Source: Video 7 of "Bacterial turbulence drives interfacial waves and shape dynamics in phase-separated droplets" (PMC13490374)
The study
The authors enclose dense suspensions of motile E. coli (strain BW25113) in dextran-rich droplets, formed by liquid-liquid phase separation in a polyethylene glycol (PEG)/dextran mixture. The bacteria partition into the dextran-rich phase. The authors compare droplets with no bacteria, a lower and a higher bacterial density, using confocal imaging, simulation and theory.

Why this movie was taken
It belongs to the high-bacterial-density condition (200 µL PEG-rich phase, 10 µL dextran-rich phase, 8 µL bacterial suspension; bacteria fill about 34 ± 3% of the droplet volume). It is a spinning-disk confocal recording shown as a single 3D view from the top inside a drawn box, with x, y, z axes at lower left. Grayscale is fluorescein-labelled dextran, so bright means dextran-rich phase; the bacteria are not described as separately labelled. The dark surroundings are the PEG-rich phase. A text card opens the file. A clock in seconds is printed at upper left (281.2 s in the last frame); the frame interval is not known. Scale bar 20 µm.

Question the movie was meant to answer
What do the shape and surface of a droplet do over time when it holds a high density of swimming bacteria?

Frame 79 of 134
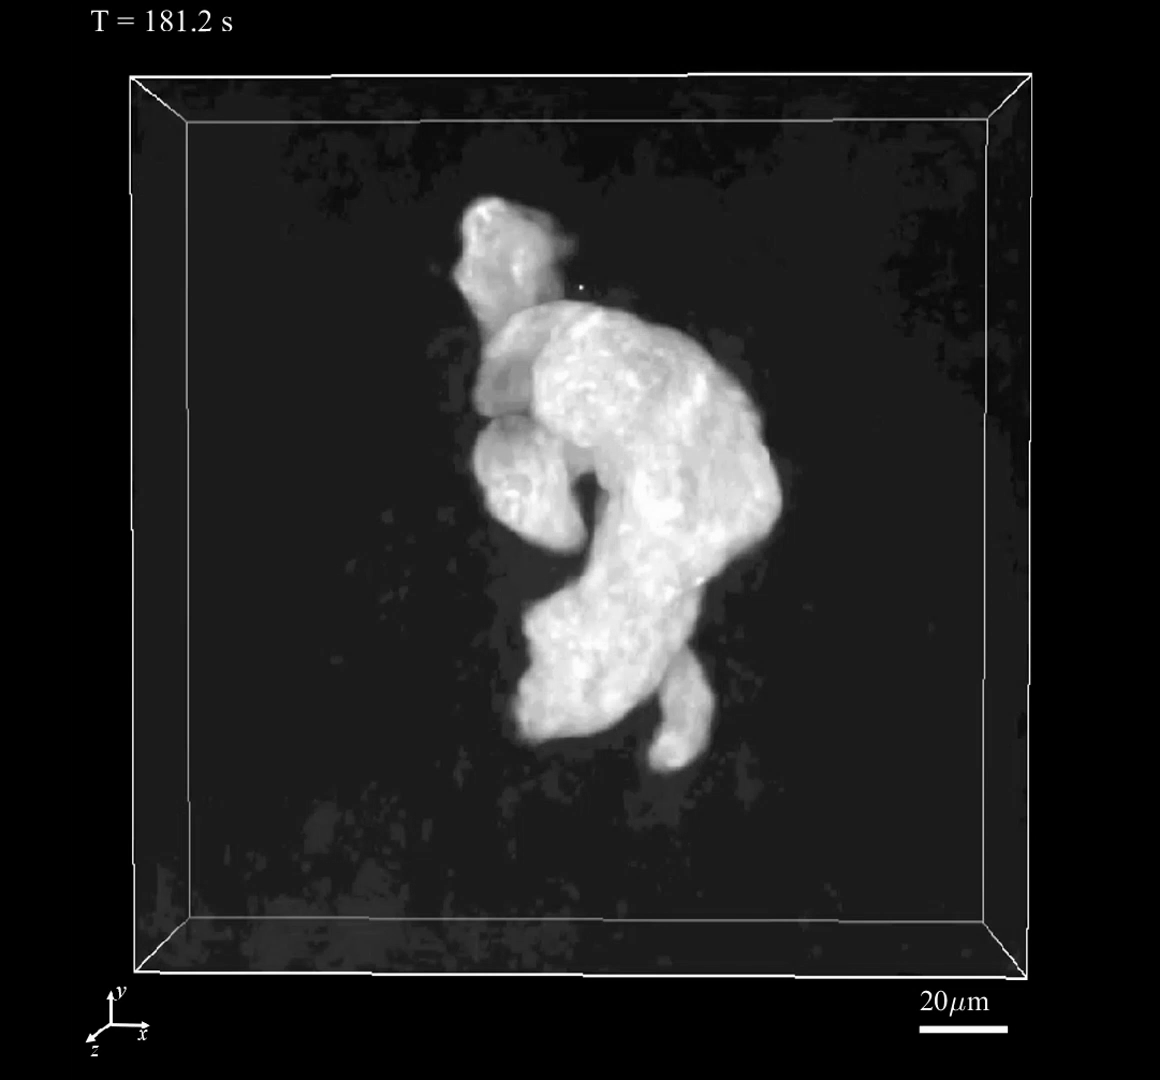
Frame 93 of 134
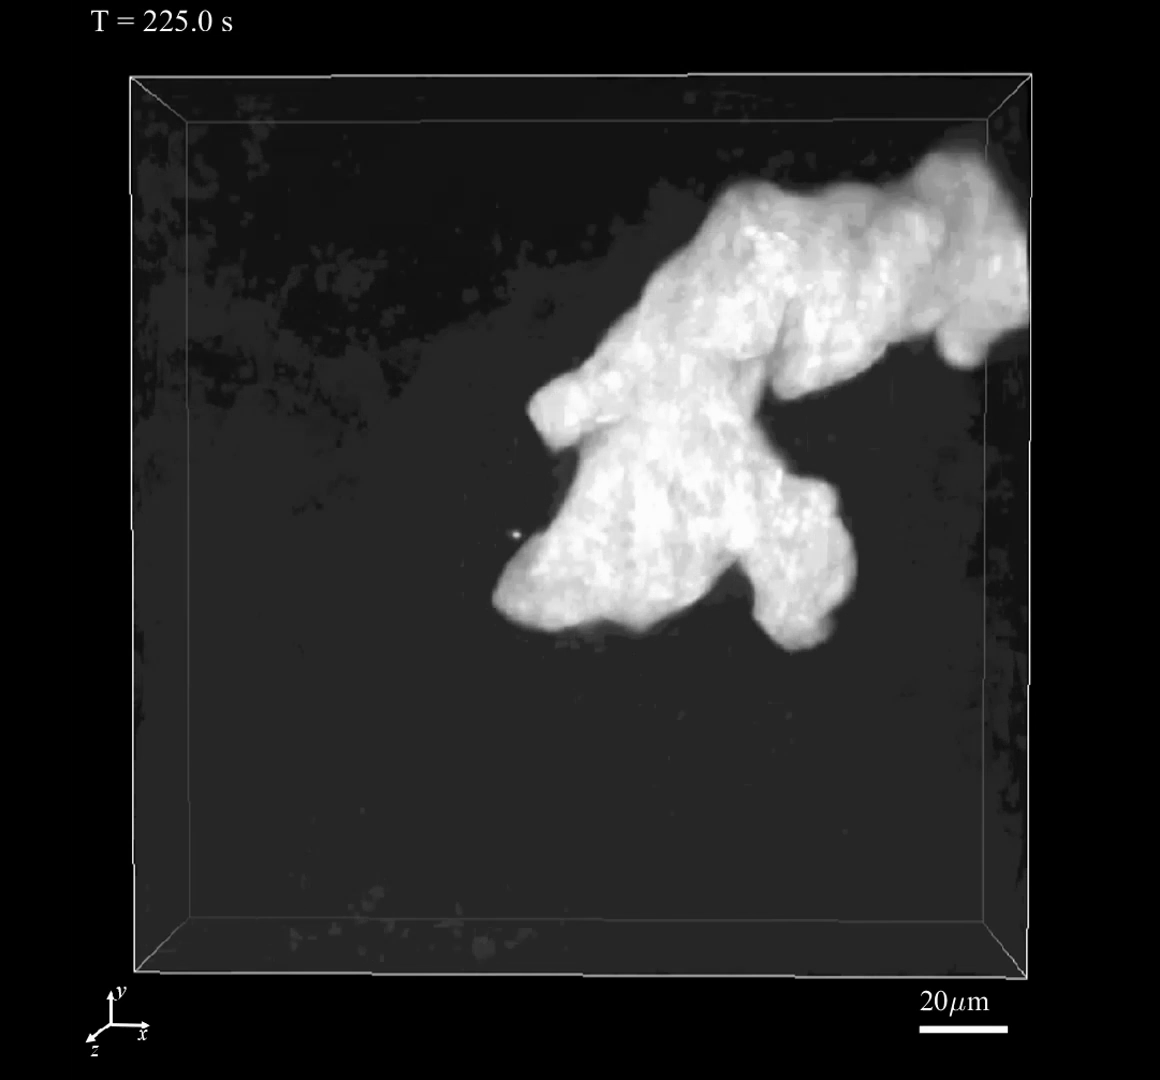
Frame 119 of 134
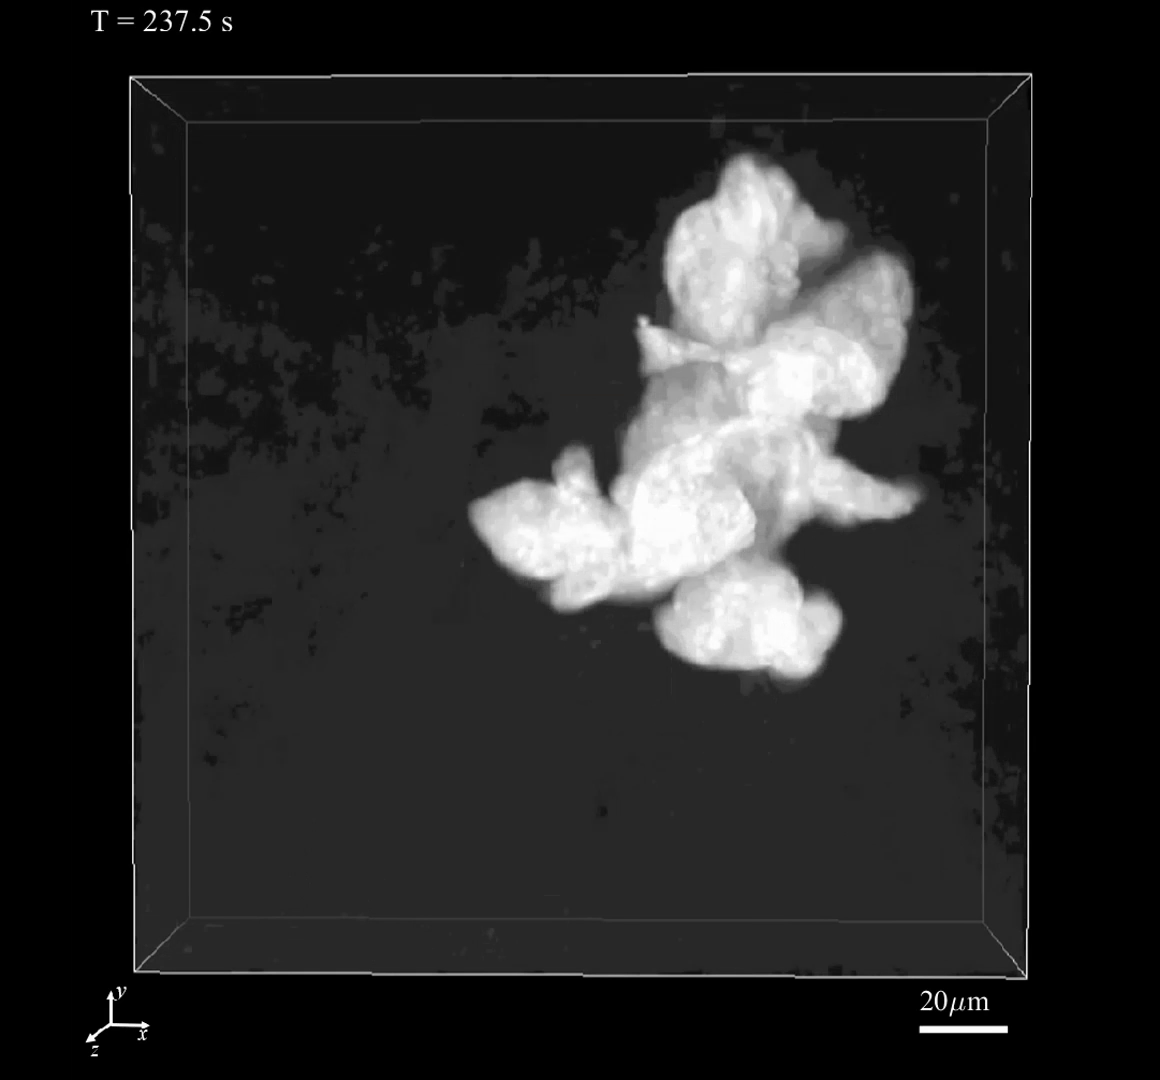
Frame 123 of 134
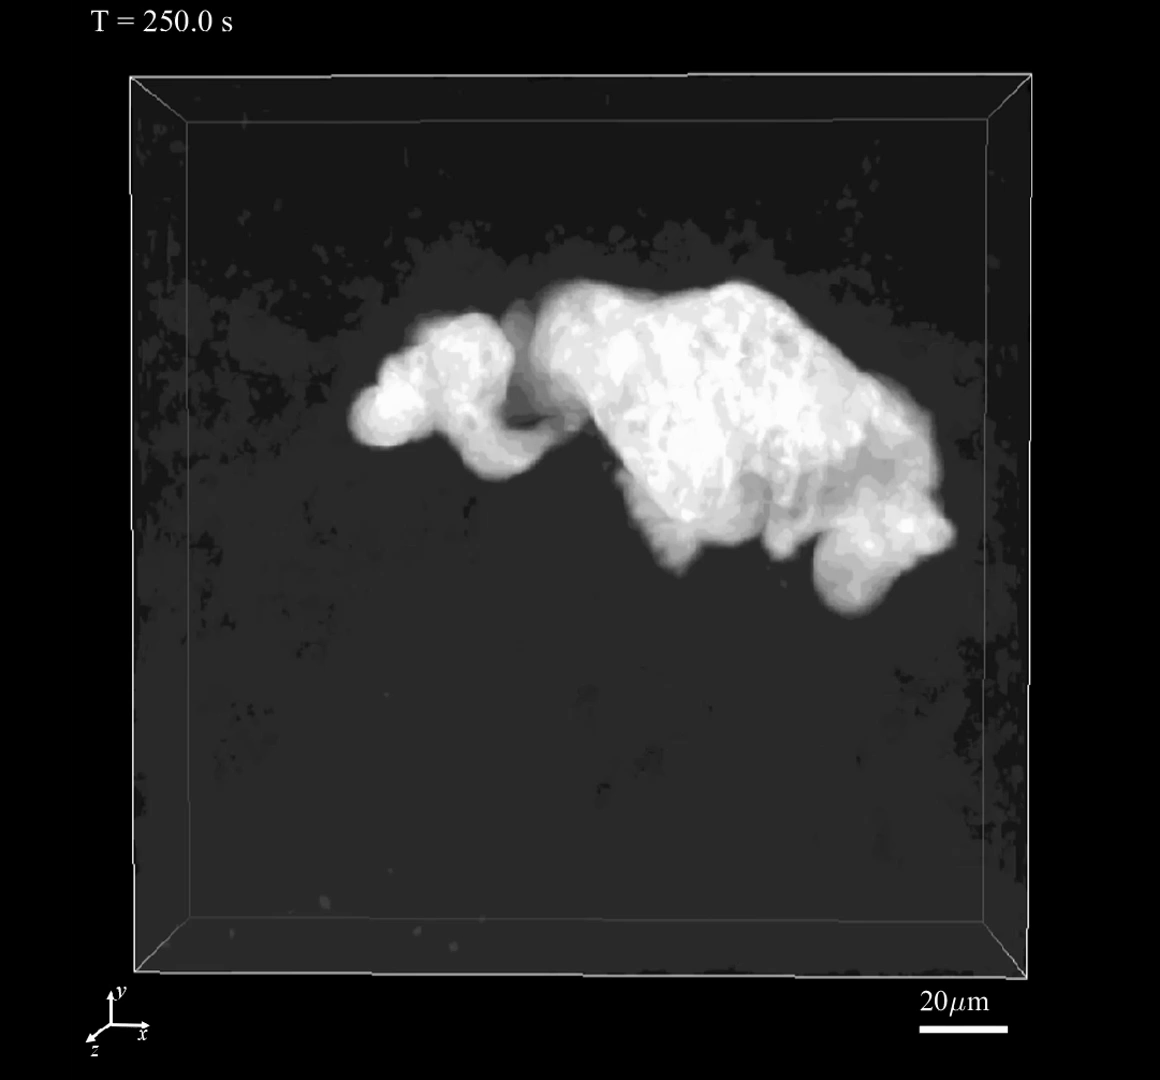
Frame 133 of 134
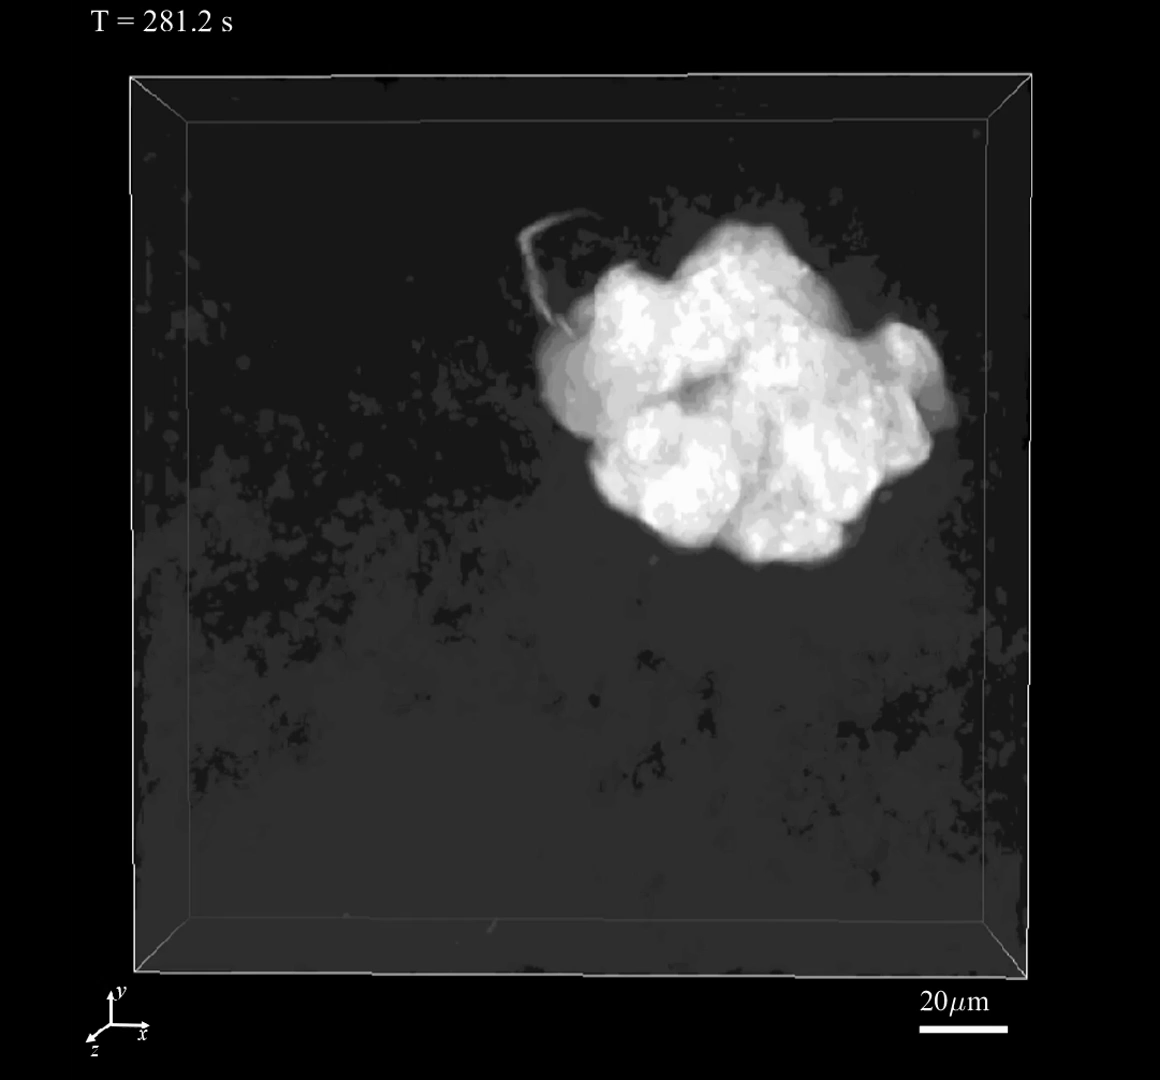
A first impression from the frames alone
Short-lived handle: a gap as dark as the PEG-rich phase opens and vanishes within one imaging interval each way. Seen: at 225.0 s there is no such gap. At 231.2 s a gap of about 12 by 6 µm is enclosed by dextran, including a thin dim bridge, and its floor is as dark as the surroundings. At 237.5 s it is gone. Earlier hollows mostly had a dextran floor, so this is the best evidence for a change of topology. Inference: a lobe pushed by swimmers bent back and fused, and the handle then closed or ruptured within about 6 s. The authors marked the gap, so its presence is expected. The unexplained parts are its route of formation and its short life.

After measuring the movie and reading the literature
Brief see-through gap in a bacteria-driven droplet
In 1 of 46 snapshots, a droplet churned by swimming bacteria shows a ringed gap that looks see-through; the authors already marked it as a hole, its brief appearance is what coarse time sampling would give, and whether it is a true 3D hole cannot be tested from the movie.

Whether this gap is a true handle cannot be tested here: that needs z-sections or raw volumes, and only one top-view rendering of one event is available.

The droplet is a dextran-rich liquid body stirred from inside by dense swimming E. coli. The first reader picked out a dark gap ringed by dextran at 231.2 s and absent one time point either side. The pixels bear this out. The gap is about 9-12 by 5-8 µm depending on threshold, and its floor (34-39 grey) matches the surrounding PEG-rich phase (38). However, frames 95-118 are one frozen volume held for an arrow, so the event spans three snapshots 6.25 s apart.

Across 46 volumes, four have an enclosed gap reaching background, but only this one keeps a complete rim at every threshold tested; better-ringed pockets elsewhere have raised floors. A caution is that the displayed background brightens through the movie, from 17 to 44, so the match is a weaker test late on, where all four lie. None of the three other movies scanned shows an equivalent.

The short life is not a puzzle. After centring, outlines one interval apart overlap by 0.57, only a little above the 0.51-0.52 of later pairs, and the steps around the gap are typical. Another droplet, in Movie 8, loses most of its overlap within about 2-4 s, though its curve is noisy. With reported mean flow of 4 µm/s and bursts to 15-20, a gap this size can plausibly come and go between snapshots. The data bound its life only below 12.5 s.

The left bridge is dimmer than its neighbours and stepped, so it may lie at another depth. Movie 8 shows a smaller, partial look-alike, made when an arm swings behind a notch. The stack probably also takes 1.2-2.3 s, during which flow moves material several micrometres (inference). My judgement is about 50% handle, 30% overlap, 17% scan-time distortion.

The authors already report it: the legend says the arrow 'highlights the emergence of a hole on the droplet surface, indicating topological changes'. The text passages and supplementary figures I checked do not count holes, measure genus or discuss closure; main Fig. 4c was not available. The nearest other paper opened, on nematic drops turning into tori, has a different driver (PMC10328399). What remains beyond the source is a sampling limit, and how the gap formed is untested.

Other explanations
1) Overlap in projection: the left bridge passes above or below without joining. For: it is dimmer and stepped; Movie 8 frames 46-52 show a notch turned into a small enclosed pocket as a dimmer arm swings behind. Against: no sharp occluding edge seen where it meets lobe and body; the Movie 8 pocket is smaller (1.7-5.5 µm²) with a raised floor (44 against 19), so it is only a partial match. About 30%.
2) Time shear in the z scan: at the stated 25 or 50 µm/s a 58 µm stack takes about 1.2-2.3 s, in which mean flow moves material about 5-9 µm. The frame size of this movie is not stated, so the scan time is inferred. About 17% as main cause; untested.
3) Film puncture instead of arm fusion: no intermediate sampled; untestable. Part of the 50% handle case.
4) Denoising, compression or display error: denoise.ai is used and background display drifts, but a 10 µm gap is unlikely to be invented. <3%.
5) A continuous thin film across the gap: none visible, floor within 1-4 grey levels of outside; a dim one cannot be excluded given the raised late background.

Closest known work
PMC13490374 (source; opened, passages read): same event, already arrowed as a hole. Left over: its absence one interval later, which is a sampling limit. PMC10328399 (opened, passages read; nearest other paper): nematic droplets go from sphere-like to torus; same kind of topology change, but driven by liquid-crystal elasticity, not swimmers. PMC9407364 (not opened, abstract only): E. coli in lipid vesicles extrude tubes; membrane-bounded, no handle mentioned. PMC10133263 (not opened, abstract only): kinesin/microtubule vortex flow in PEG/dextran droplets, no handle mentioned. Six searches returned no other swimmer-driven droplet handle; they cover titles and abstracts of open papers only.

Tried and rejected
Duration by frame number: rejected, 24 of the 27 file frames are one frozen volume. Unusually fast change around the gap: rejected, overlap with neighbours is ordinary. Uniqueness of a background floor alone: rejected, 4 of 46 volumes have one; only floor plus complete rim is unique. Repeat in Movie 8 frames 48-50: rejected as a handle, a notch overlapped by a dimmer arm. Genus: not possible from one rendered view.

